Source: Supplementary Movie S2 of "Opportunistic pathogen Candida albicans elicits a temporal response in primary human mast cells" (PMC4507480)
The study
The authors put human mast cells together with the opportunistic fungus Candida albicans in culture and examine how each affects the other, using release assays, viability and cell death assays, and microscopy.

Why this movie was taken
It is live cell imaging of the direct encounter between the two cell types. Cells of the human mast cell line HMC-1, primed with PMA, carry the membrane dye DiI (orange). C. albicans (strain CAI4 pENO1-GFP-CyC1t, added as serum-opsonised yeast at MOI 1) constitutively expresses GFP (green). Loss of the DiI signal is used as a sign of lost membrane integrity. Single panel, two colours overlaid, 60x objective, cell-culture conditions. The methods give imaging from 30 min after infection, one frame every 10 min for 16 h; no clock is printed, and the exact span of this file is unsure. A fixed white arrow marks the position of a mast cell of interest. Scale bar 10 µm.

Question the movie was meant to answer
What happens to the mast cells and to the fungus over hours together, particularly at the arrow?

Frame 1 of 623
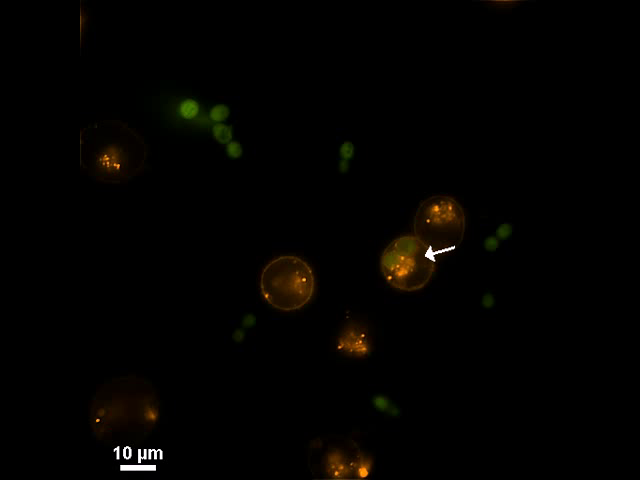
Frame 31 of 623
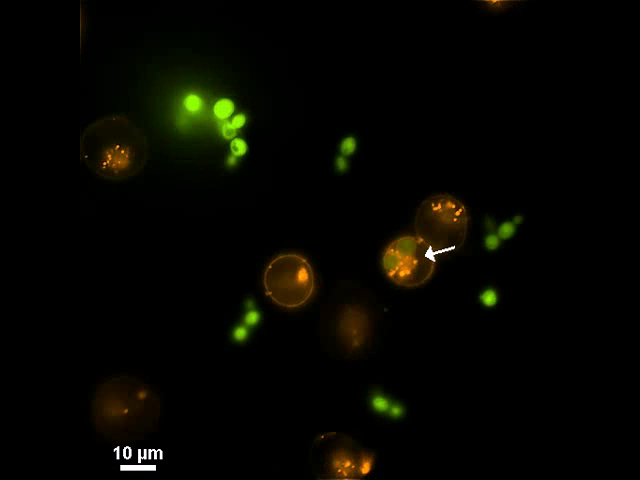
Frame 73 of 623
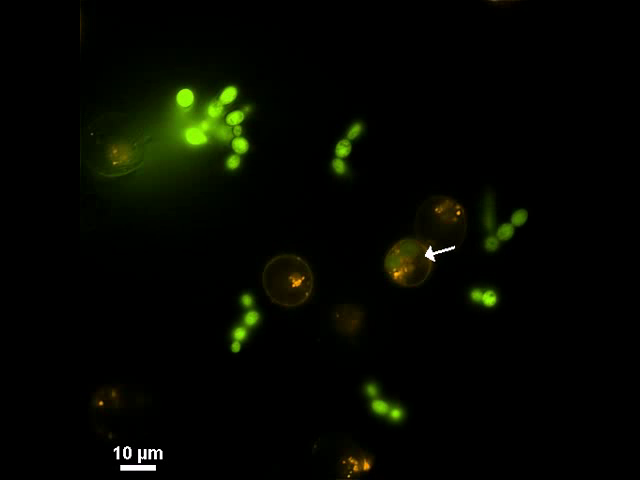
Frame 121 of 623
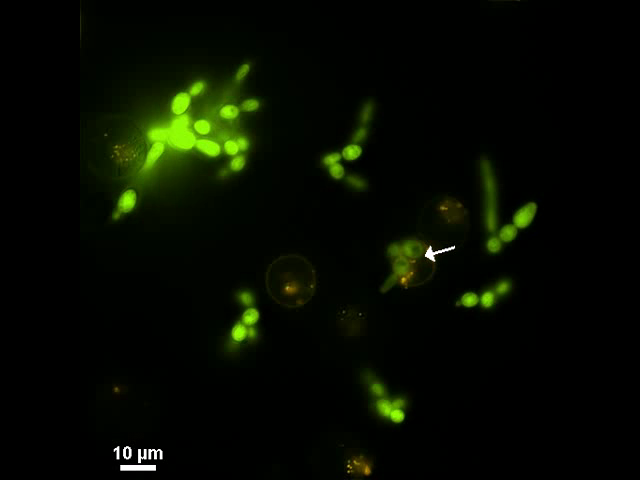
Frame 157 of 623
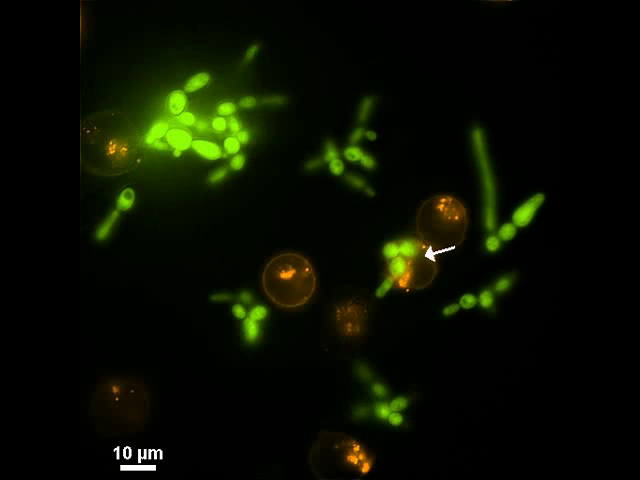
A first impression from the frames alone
Internal yeast stay at starting GFP level for hours, then switch on growth and GFP without being cleared. Seen: at frame 1 free and internal yeast are similarly dim. Free cells then brighten strongly and bud by frames 18-73, while the internal pair stays dim and unbudded until about frames 103-121; GFP catches up by 155-157 and budding follows by 181. The gap arises because the internal cells fail to rise, not because they fall. Inference: this looks more like a reversible growth and expression arrest (nutrient or glucose limitation, or a cytosol kept acid) than progressive killing. The first deformation of the host edge comes before the GFP rise, so growth may restart before the reporter recovers, possibly as the phagosome leaks or loses acidity. This is one host only, in one optical section.

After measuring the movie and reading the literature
Swallowed yeast pause for hours, then regrow
In both mast cells that could be followed, two trapped yeast stayed dim and showed no new cell for roughly 2.5 and 7 hours of filming while free yeast nearby brightened and multiplied, and then growth from the trapped group resumed and it emerged.

What could not be tested comes first: nothing here reports pH, nutrients, phagosome integrity or true enclosure, and both hosts were chosen by the authors because they ended in outgrowth. The lag is seen; its cause is not.

In the arrowed mast cell of Movie S2, two yeast sit as dye-excluding holes inside a closed DiI rim. At the first image they are about as green as free yeast nearby (peak ratio 0.86). Over 50 minutes 6 of 6 well-tracked free yeast brighten 2.9-fold or more; the internal two gain only 1.2-1.6-fold and stop. The ratio falls to 0.21. A germ tube then appears at frames 97-103, the body count goes from two to four at frame 109, and GFP overtakes the free cells by frames 145-151. The six-frame step fits 10 minutes, so the lag is about 160-180 minutes.

Focus and display do not explain it: summed GFP is flat to frame 91, blurred free pairs still rise, and same-frame ratios cancel gain. Division is less striking than GFP: neighbouring free pairs reach three bodies by frame 61, so the gap by count is about 80 minutes, although one free cell visibly buds by frames 31-37.

It repeats in 1 of 1 other live movie. S3's internal pair stays two until about frame 247, some 410 minutes, while the free colony expands. Not everything matches. There internal GFP falls by 40-45% from its early peak and, haze subtracted, regains only its start level (46 to 76). The bud and GFP rise arrive together with the rim still apparently closed, so the reader's 'edge first, then GFP' and the leakage idea do not generalise. I could not follow individual S3 cells, so regrowth of both is not shown.

The best explanation is a reversible hold on growth and on a glycolytic reporter. Acid quenching or turnover of GFP may contribute, especially in S3; ACT1p-GFP was not dimmer in neutrophil-internalised yeast. In macrophages, departure from glycolysis and return after escape are known, though hyphae there reach about 25 µm at three hours. This is therefore a new case of a known kind.

The source paper does not describe the lag. It says yeast grew intracellularly in the first hours, yet Fig 5 shows two dim cells at 100 minutes in A and 400 minutes in B. The authors concede that inside and attached cells cannot be separated with certainty; a bright growing chain lying against another host argues mildly against mere contact. A pH-insensitive reporter, an outside-only stain and unselected hosts would settle it.

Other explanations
1. Acid quenching of GFP (main cause 0.2). For: S3 fall of 40-45% without division. Against: does not by itself explain missing buds; ACT1p-GFP not dimmer in neutrophils (PMC3528649). Not testable here.
2. Killing of all internal cells (0.02). Against: regrowth in 2 of 2 hosts. Loss of one of the two S3 cells is not excluded.
3. Focus (0.06). For: internal cells look softer. Against: summed GFP stays flat, blurred free pair f348 still rises 6.8 to 24.2 kAU by f31.
4. Lamp or display drift (0.01). Same-frame ratio excludes it.
5. Yeast attached outside, above or below the host (0.1). The authors say inside and attached cannot be told apart with certainty. Against: DiI-excluding holes inside a closed rim; one free chain lying against the left host in S2 stays bright and grows, f85-157, though it is a single example and arrives late.
6. Bleaching or turnover of old GFP in arrested cells: could explain the S3 fall; untested.
7. Low oxygen slowing GFP maturation in the host: untested.
8. Uptake of already slow yeast (0.05). Starting GFP similar (ratios 0.86 and 1.03).
9. Haze from free hyphae faking the late rise in S3: tested; haze 0-14 units, rise remains 46 to 76 after subtraction.

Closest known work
Nearest opened: PMC10746240. Same: in macrophages C. albicans leaves glycolysis after uptake and resumes glycolytic growth after escape. Left as new: mast cell host, single-cell time course of a glycolytic reporter, restart while the rim still looks closed (1 of 2 hosts).
PMC6453965 (opened): growth genes repressed in phagocytosed yeast, carbon-metabolism genes up at 4 h; RNA, macrophages.
PMC3528649 (opened): neutrophils, starvation reporters rise only inside; ACT1p-GFP not reduced; 1 h snapshot.
PMC6134096 (opened): macrophages; hyphae about 25 µm at about 3 h and growth within the acid phase, unlike here.
PMC6284040 (opened): mouse mast cells engage hyphae, yeast uptake not seen in time-lapse; no lag.
PMC4507480 (opened): source paper; lag not described.
PMC7447064, PMC3789746: search hits only; zebrafish phagocytes carrying yeast or limiting filaments.

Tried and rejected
Fixed DiI subtraction: replaced by a per-frame colour ratio (it ranged about 0.9-1.9). Display drift and focus as main causes: rejected. Haze in S3: subtracted, rise remains. 'Internal GFP never falls': fails in S3. 'Stays at the starting level': only approximate in S2 (1.2-1.6x early rise). Edge deformation before GFP as a sign of leakage: not repeated in S3. Budding by f181: revised to f97-109. Automatic body counting: insensitive, missing a free bud plainly visible at f31-37, so used only with the images. Fixed disks in S3 and the fclus track: unreliable, dropped. My own earlier claims that eight free yeast were tracked, all doubled by f13 (f348 reached 1.87x), and that all four internal cells regrew: corrected.

